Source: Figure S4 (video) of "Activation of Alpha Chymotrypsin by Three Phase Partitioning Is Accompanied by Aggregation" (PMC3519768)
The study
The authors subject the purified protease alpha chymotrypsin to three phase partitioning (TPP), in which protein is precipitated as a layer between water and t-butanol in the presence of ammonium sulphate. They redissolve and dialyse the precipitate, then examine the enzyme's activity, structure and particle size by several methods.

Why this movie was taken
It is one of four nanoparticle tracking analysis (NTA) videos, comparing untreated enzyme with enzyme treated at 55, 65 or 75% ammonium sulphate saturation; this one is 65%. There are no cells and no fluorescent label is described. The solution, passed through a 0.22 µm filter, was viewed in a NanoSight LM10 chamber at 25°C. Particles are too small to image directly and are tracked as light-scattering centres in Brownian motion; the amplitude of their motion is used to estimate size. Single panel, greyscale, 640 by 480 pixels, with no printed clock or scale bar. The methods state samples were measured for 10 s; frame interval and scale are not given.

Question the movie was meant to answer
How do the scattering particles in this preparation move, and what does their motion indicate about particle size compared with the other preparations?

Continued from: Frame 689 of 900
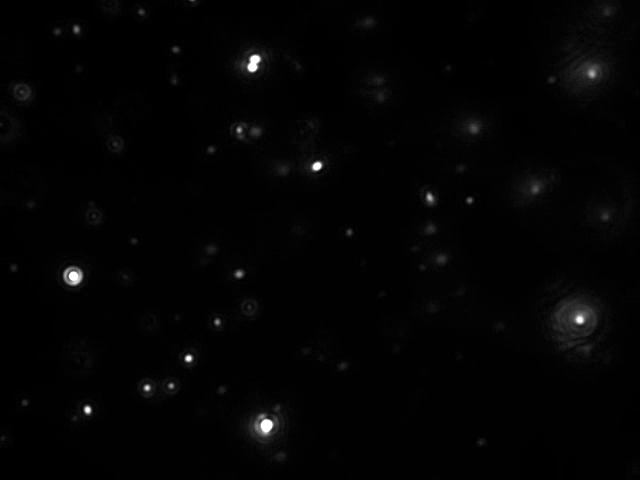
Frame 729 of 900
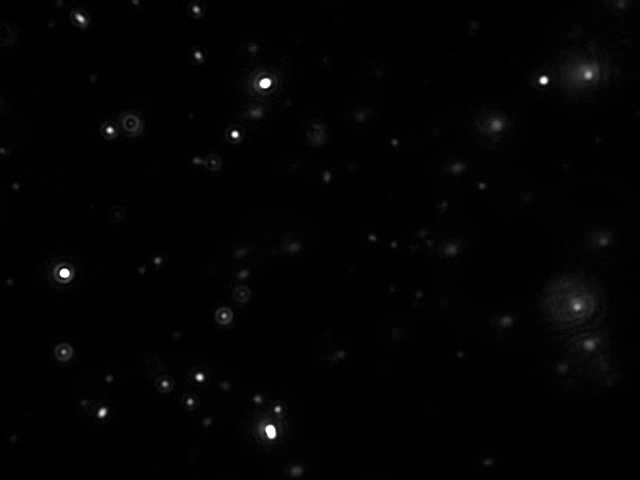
The assemblies keep diffusing, and the encounter I left open in the bright upper pair proves reversible: its cores separate at once and keep parting, to roughly four times their starting distance, while the upper member fades. The two lower-left neighbours also approach to nearly half their spacing, then part wider than before. Neither shows the durable binding expected of strong aggregation, though brief weak contact cannot be excluded. Right of centre, by contrast, the doublet flares and dims, then reopens faintly as two level units with its usual close spacing, so it alone behaves as a lasting association.

One earlier reading needs correcting: the lobe on the strong scatterer near the lower edge was probably a separate particle, because a distinct spot later clears its glare. The scatterer itself still ends elongated, so it may nonetheless be irregular.

At the lower left edge, a faint broad body becomes a narrower ring with a clear core, suggesting diffusion toward focus. Beside the upper-right defocused body, by contrast, a dim spot flares almost in place. The lower-left cluster mostly shifts right while the left-edge scatterer edges left, a mixture that weak rightward drift plus random steps can produce. Size relative to the other preparations is unresolved.

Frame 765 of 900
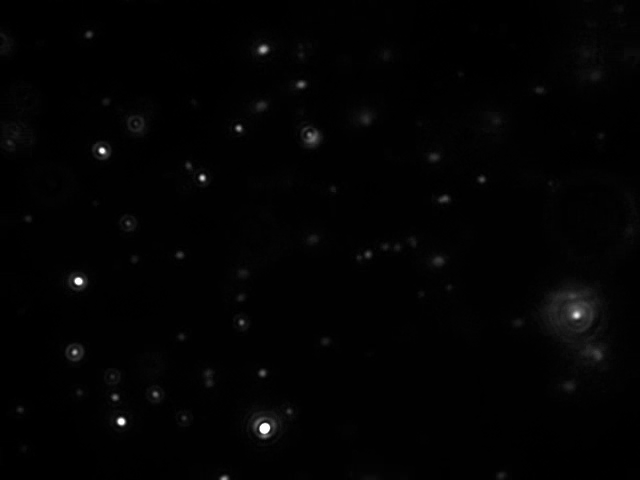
The assemblies keep diffusing, and their flicker now threatens particle identity. The bright upper scatterer moves right in successive steps while fading, as a dim particle above it brightens with a much smaller shift. Tracking that followed brightness alone could confuse the two and report a false step. The fading one also travels much farther than the small spot below it; it need not be smaller, because one path can reflect chance.

A bright lower-left particle and its faint neighbour first move apart, then close to less than half their starting distance, ending as two dim, resolved spots. They may be in weak contact or merely overlapping in projection. The upper-left pair, by contrast, roughly doubles its spacing. Beside the strong lower scatterer, the small spot moves well clear, confirming it as a separate particle.

Right of centre, the doublet flares as a compact spot, then reopens into two nearly level units. Followed without a break, its two parts have kept the same close spacing while typical particles wandered many times that distance, so they are almost certainly linked. Faint particles nearby line up but remain distinct. Nothing shows new lasting aggregation, and size relative to the other preparations remains unresolved.

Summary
Alpha chymotrypsin monomers scatter too little light to be seen here, so the visible population is probably enzyme assemblies, with possible contaminants, left after TPP, redissolving and dialysis. Water molecules buffet these particles, and smaller ones diffuse faster. With no clock, I give times as frames. From frame 99 to 765, the last view, several dozen separate scatterers stay dispersed and move independently. Their mean squared displacement grows in proportion to elapsed frames, as in Brownian motion. A weak rightward drift is shared across the field, pausing or slightly reversing around 331–390, but it is small beside the random steps. Particles repeatedly dim and flare, so brightness at one moment reports size poorly, although typically brighter particles do move somewhat more slowly. Most close encounters reverse: the left-edge pair overlaps and parts by 601, and the bright upper pair nearly touches by 689, then separates by 729. The strongest scatterer, right of centre, is one persistent doublet from its first resolved view near 171 to 765. I saw no clear case of lasting new aggregation.

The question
This movie shows the motion, and the companion movies allow a relative answer. Scatterers take independent, reversing steps (143, 465, 513). Mobility differs between particles more than chance predicts, and a particle that is slow in the first half of its track tends to be slow in the second, so sizes are genuinely mixed. Tracked in the same way and corrected for drift, particles here diffuse at about half the rate of those in untreated enzyme. The 55% preparation lies between them and the 75% one is slightly slower still. If all four movies share the same magnification, frame rate and viscosity, visible particles after 65% treatment have about twice the apparent diameter of those in untreated enzyme, because diffusion varies inversely with diameter (PMC6389903). Brighter particles taken alone give the same order. This suggests that TPP leaves larger assemblies, more so at 65 and 75% than at 55%. It does not give a size in nanometres, because scale and frame interval are missing, and it says nothing about enzyme too small to scatter visibly or whether each particle is protein.

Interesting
The doublet (171–765) keeps its spacing while its axis turns, and diffuses about a quarter as fast as a typical particle. I am confident its two parts are linked, but not that they are protein. It is probably too large for the filter, suggesting association afterwards or contamination. Refiltering just before imaging, blank buffer and electron microscopy would test this.

Flicker often occurs with little displacement (143, 175, 559), and brightness stays partly correlated over about ten frames. The untreated and other treated preparations flicker similarly, so it is not a mark of TPP at 65%. Submicrometre aggregates should rotate within milliseconds, so slow flares may instead reflect larger bodies, interference or depth. Faster imaging with known frame timing, depolarised scattering and spherical bead controls could separate these.

Near contacts usually come apart (601, 663, 729), which could mean that dialysed assemblies repel or bind only weakly. I have low confidence, because many contacts may be overlaps at different depths. Three-dimensional tracking across salt concentration and pH, with zeta potential and particle counts over hours, would test colloidal stability.

